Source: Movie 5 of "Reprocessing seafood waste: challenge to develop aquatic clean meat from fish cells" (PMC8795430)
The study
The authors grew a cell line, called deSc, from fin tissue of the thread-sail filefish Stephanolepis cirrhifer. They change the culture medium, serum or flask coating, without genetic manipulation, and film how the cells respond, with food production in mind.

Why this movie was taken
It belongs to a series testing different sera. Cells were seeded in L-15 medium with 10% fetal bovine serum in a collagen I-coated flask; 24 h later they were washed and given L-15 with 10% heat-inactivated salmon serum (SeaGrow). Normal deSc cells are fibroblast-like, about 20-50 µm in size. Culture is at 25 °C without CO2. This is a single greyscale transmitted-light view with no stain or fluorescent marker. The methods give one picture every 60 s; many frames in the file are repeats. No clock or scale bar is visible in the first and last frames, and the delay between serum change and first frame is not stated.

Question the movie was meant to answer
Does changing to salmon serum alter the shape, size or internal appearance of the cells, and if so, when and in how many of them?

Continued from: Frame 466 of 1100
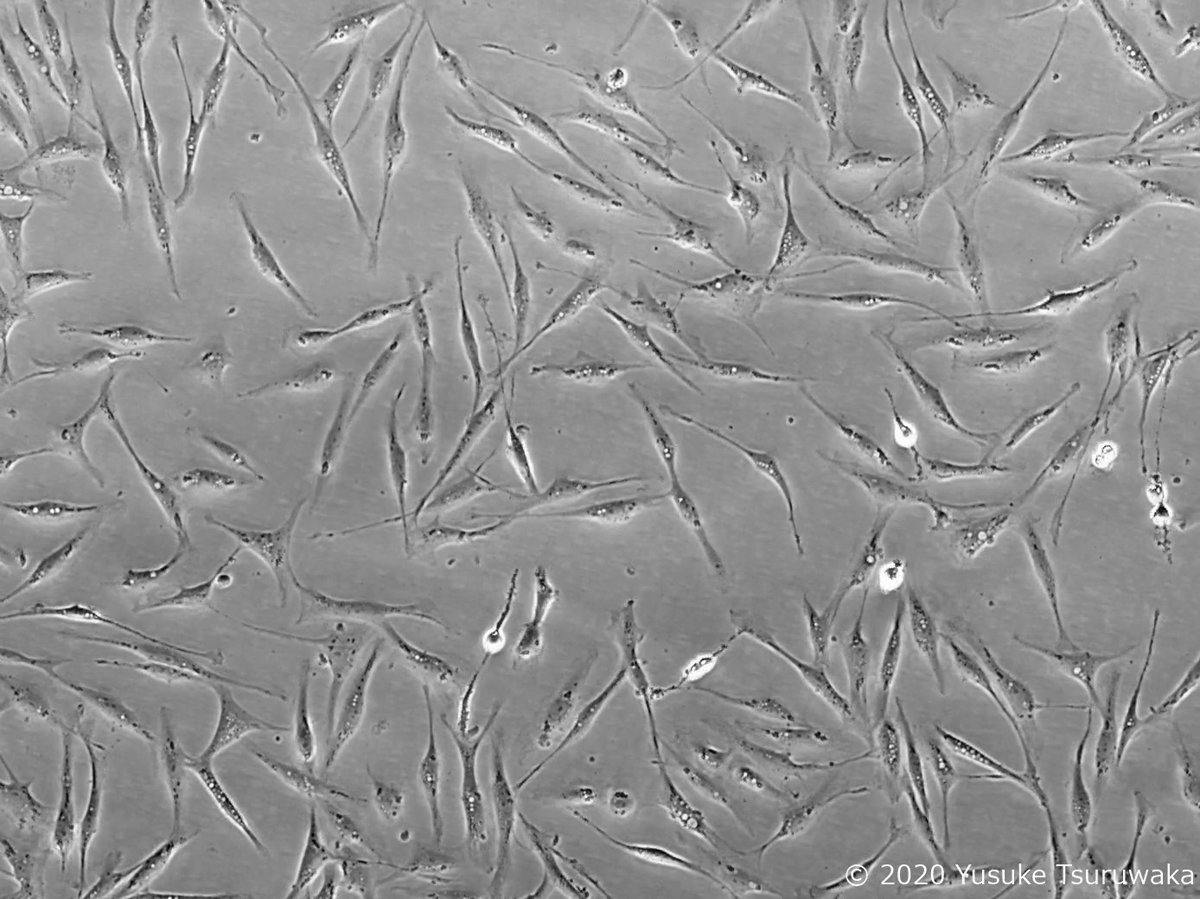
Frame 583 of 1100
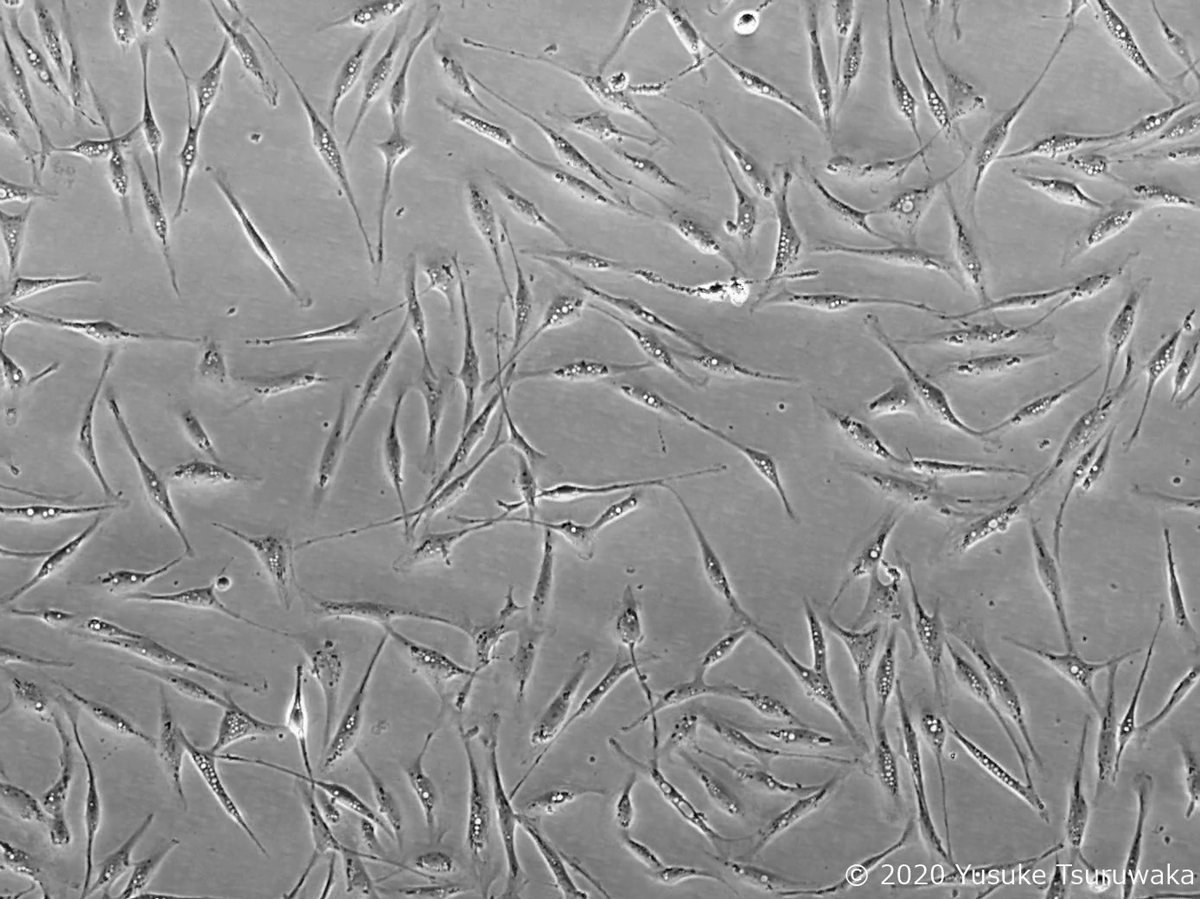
The deSc cells keep completing divisions and returning to fibroblast form, so mitotic rounding under salmon serum is transient. Below the centre, a spindle thickens and rounds, becomes two bodies, then respreads as tapering cells. Respreading takes longer than rounding and separation, probably because the daughters must relax their cortex and rebuild adhesions. Cells at the left, upper right and bottom follow similar sequences at different times, so divisions are spread across the interval rather than synchronous.

Most earlier rounded cells flatten again, which weakens death as their general explanation. One at right centre instead turns irregular and leaves a ragged, bright remnant among its neighbours, so its fate is uncertain. Only a few bright, contracted cells are now present.

Bright perinuclear vesicles become more conspicuous in many non-dividing spindles, strengthening the case for a real change in contents. Lipid droplets loaded from serum are plausible, but swollen endosomes or vacuoles would look alike.

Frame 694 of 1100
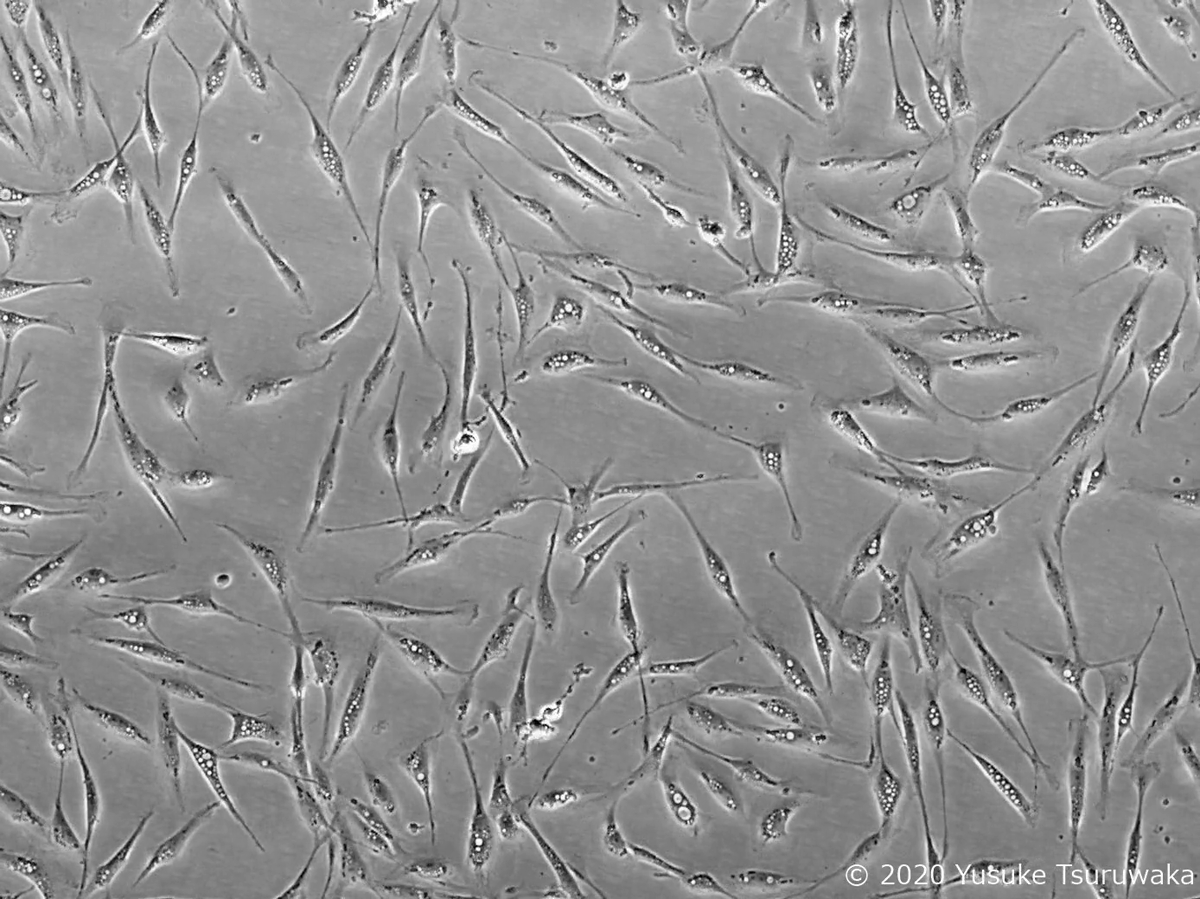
The deSc cells now show the clearest internal response so far: bright, round vesicles around the nucleus are larger and more numerous in most spindles, while the outline stays fibroblastic. The change is gradual and shared by neighbours far apart, including cells that do not divide in this interval, so a fault in a few sick cells is unlikely. Uptake of salmon lipids into droplets is a good candidate, but swollen endosomes or vacuoles still look the same, and a bovine-serum control is missing from this movie.

Vesicle-bearing layers also keep dividing. At lower left, a contracted spindle rounds, splits into two bodies and respreads as end-to-end spindles; it is two bodies within about 25 frames. A slender, isolated spindle at upper left also contracts, pairs and elongates along its old axis. Below the centre, a cell rounds, leaving beaded retraction strands, then becomes two adjoining bodies, one still bright and one lumpy, so division is the likelier reading, with blebbing as it ends.

The long-isolated bright cell at the top persists as a shrunken remnant lodged against a neighbour, without spreading.

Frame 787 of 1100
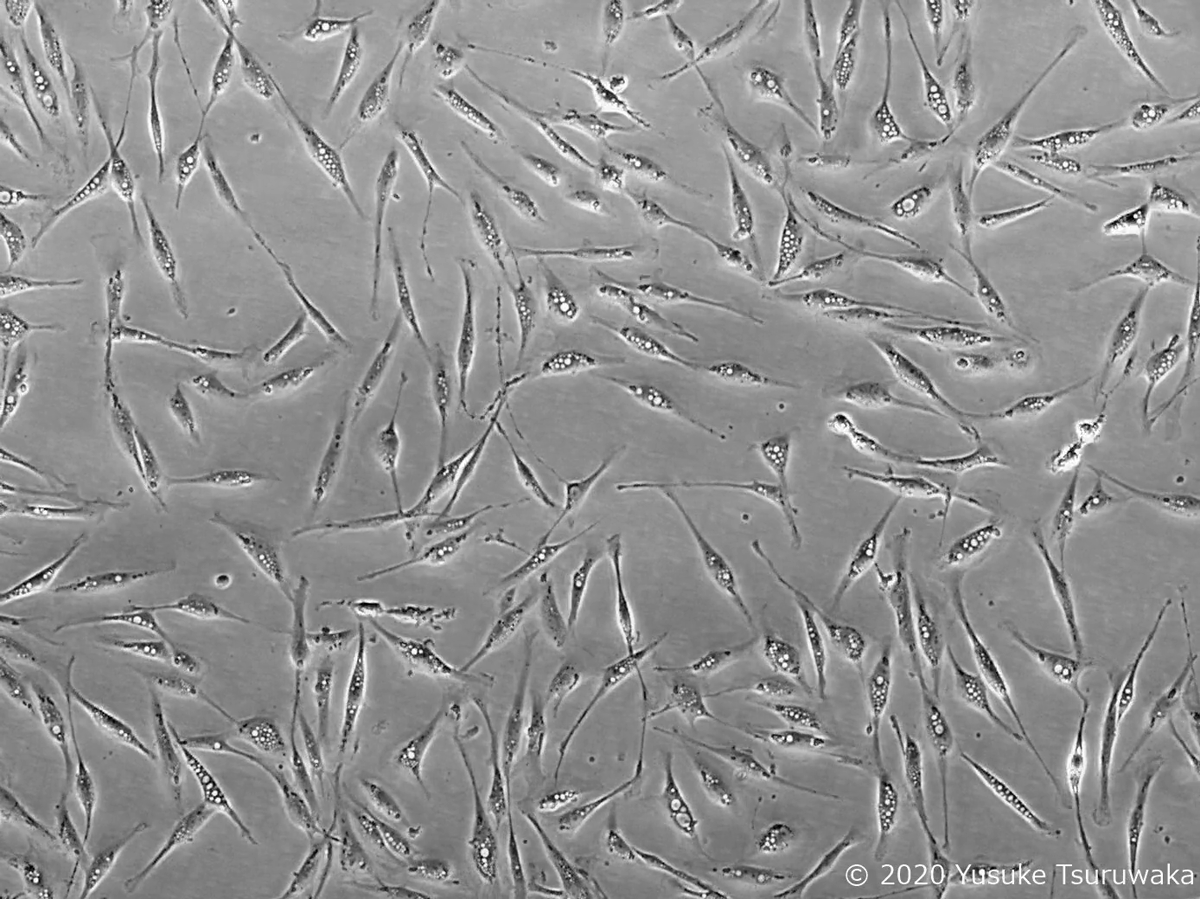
The deSc cells divide in a burst while carrying their vesicles, so whatever fills them does not stop mitosis. At least six cells round and split over roughly 45 to 95 minutes at 60 s per picture, including two neighbours at upper centre that yield four small bodies almost together. At right centre, a cell rounds, pairs and flattens into two bodies that both contain bright vesicles, as expected if cytoplasmic contents are shared at cytokinesis. The horizontal spindle left of the lower centre instead thickens without fully rounding, then becomes two lumpy bodies in line, probably because its ends stay anchored.

The two bodies below the centre flatten into small cells, which supports division there.

Most non-dividing cells remain slender and full of large vesicles, with only modest further enlargement; vesicle density in the cell layer rises by about a sixth. Loading therefore continues. Lipid storage remains plausible but unproven.

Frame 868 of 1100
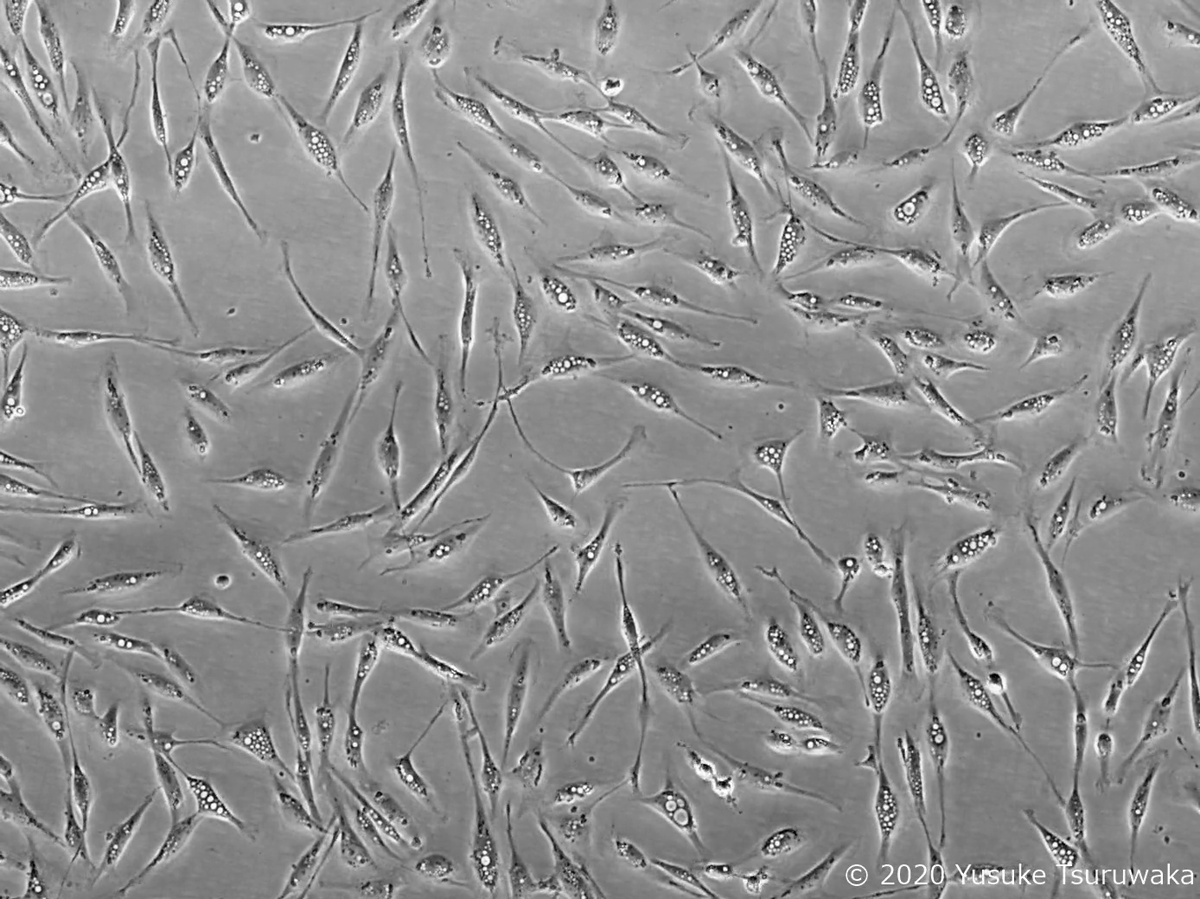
The deSc layer goes through a heavier wave of division, with at least ten cells rounding and splitting over roughly 40 to 80 minutes at 60 s per picture. Most have flattened again by now, so few bright cells remain. The fields at upper right and right centre hold many shorter cells where longer spindles lay. Much of this drop in cell size is therefore probably halving at cytokinesis, rather than shrinkage caused by salmon serum.

At lower right, a long spindle rounds between beaded retraction strands and splits. One daughter has already tapered while the other is still compact and bright, so sisters rebuild adhesion at different rates. Nearby, a vesicle-filled cell rounds with its vesicles still visible and yields two side-by-side daughters that both contain them, supporting inheritance of this cargo through mitosis.

Vesicles remain large and widespread, and their density in the cell layer rises by about another tenth. A triangular, undivided cell at right centre stays full of them. Loading is thus outpacing or at least matching the dilution that new cell growth would bring.

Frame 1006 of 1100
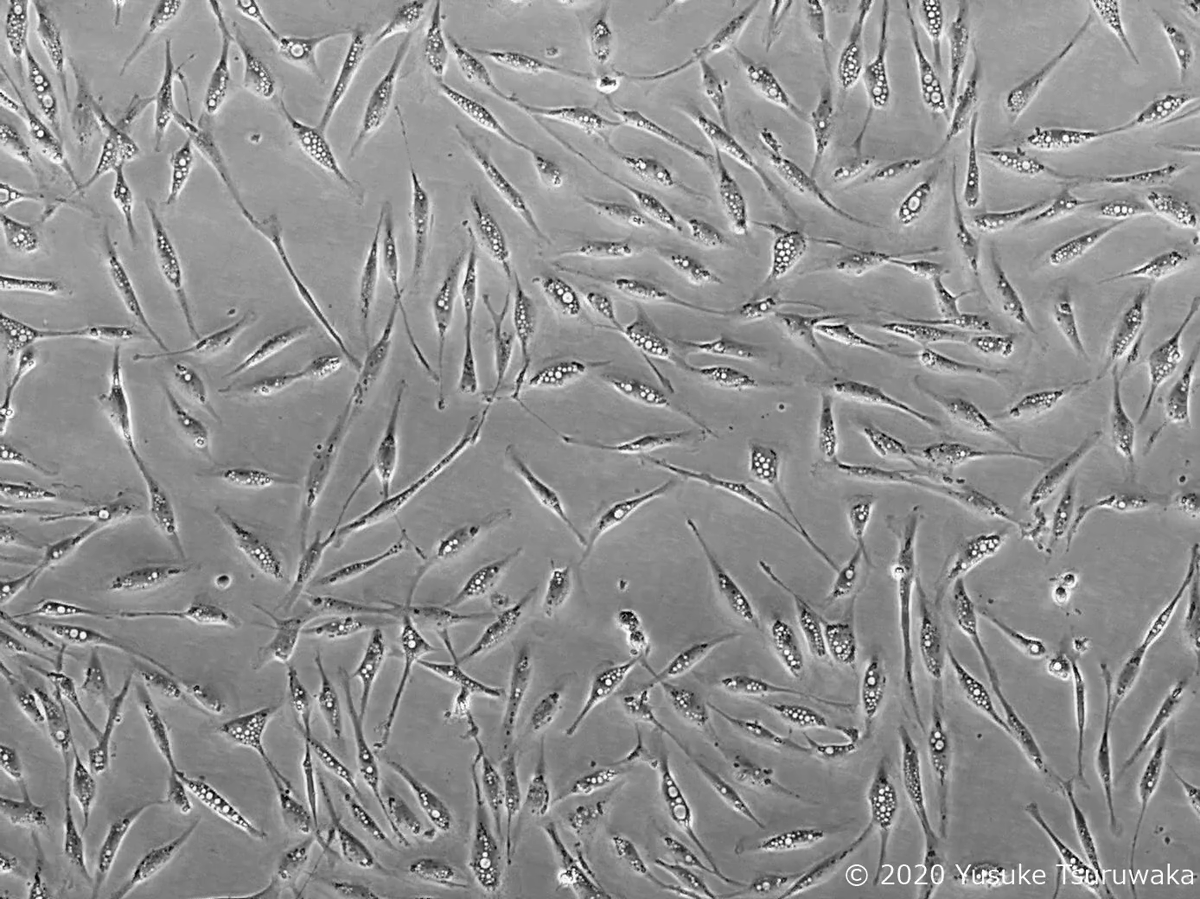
The deSc cells recover from the last division wave, and a smaller one follows. In the right-centre field, many short daughters have lengthened into slender, locally parallel spindles, which supports halving at cytokinesis, not lasting shrinkage, as the cause of their small size.

New divisions come from scattered cells over some 70 to 140 minutes at 60 s per picture. Left of centre, a spindle contracts into a bright body and becomes two end-to-end, vesicle-bearing cells; another nearby rounds and yields side-by-side daughters, which quickly taper. At right, two touching neighbours round almost together and each splits, leaving bodies still unspread. One of the crossed spindles below the centre stays round longer, for about 40 frames, then splits into two bodies that turn dark and lumpy, so its mitosis is slow but completed.

Vesicles stay large and become denser in the cell layer, by about a quarter, and the triangular cell at right centre is now packed with bigger ones than before. Loading therefore has not reached a plateau, although lipid identity remains unproven.

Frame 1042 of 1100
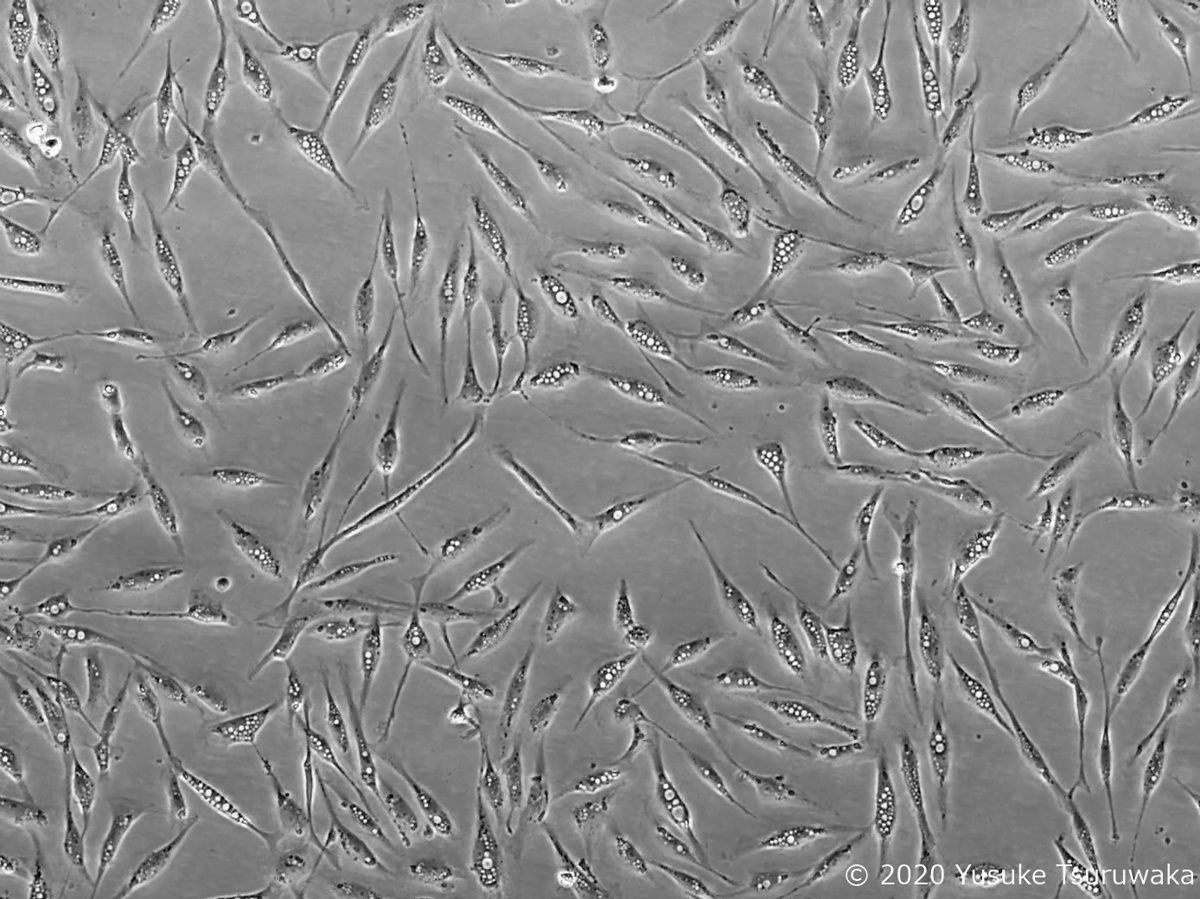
The deSc cells continue to divide one by one. The upper of two end-to-end spindles near the left edge contracts into a bright body, elongates and pinches into two, then flattens into daughters along its old axis. Contraction to separation takes about 20 frames, or 10 to 20 minutes at 60 s per picture. Its lower neighbour stays spread, so rounding is a decision of the single cell. At upper left another cell rounds and has only just become two bright bodies, so the two divisions are staggered.

The dark, lumpy daughters below the centre begin to recover: one draws out into a tapering, vesicle-bearing cell while the other is still compact, so slow mitosis is followed by uneven respreading. The bright bodies at right also respread, supporting recent divisions there.

Non-dividing spindles keep their form and large vesicles without clear further growth, but this interval is too short to show a slow rise.

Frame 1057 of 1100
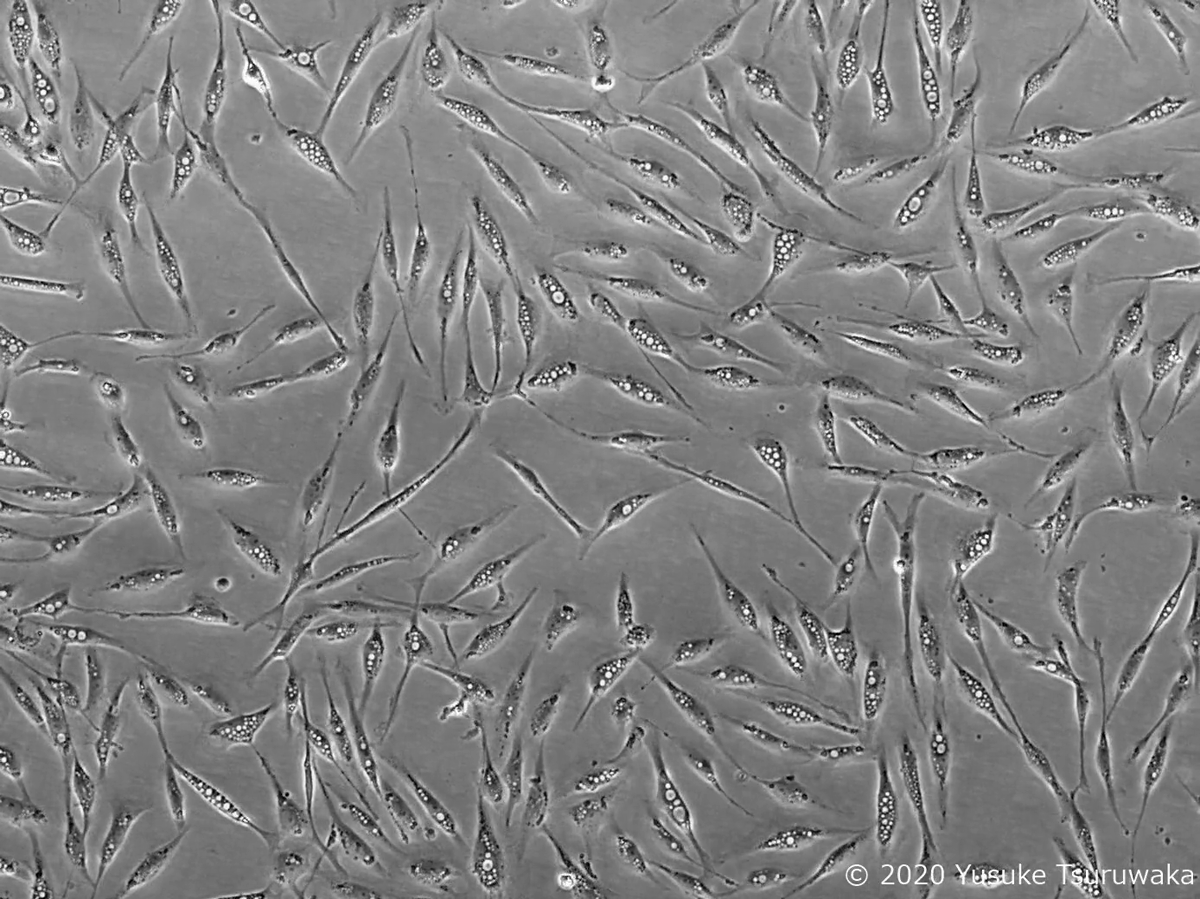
The deSc cells finish one division as another probably begins, so the staggered turnover continues over roughly 7 to 15 minutes at 60 s per picture. The upper-left pair caught just after separating lose their bright rims and flatten into low bodies among their neighbours, as expected when the cortex relaxes and adhesions re-form, which supports mitosis there. Near the top left, a vesicle-bearing spindle shortens into a bright, thickened body with its ends still tapering. Mitotic entry is likely, but it has not yet rounded fully or split, so a passing contraction remains possible.

The daughters near the left edge keep recovering: the rounder upper one loses its halo and broadens, while its lower sister stays drawn out as a tapering cell.

Elsewhere the spindles shift only slightly, and their vesicles do not visibly grow or shrink. The interval is brief and the illumination is falling, so this does not test whether loading has stopped.

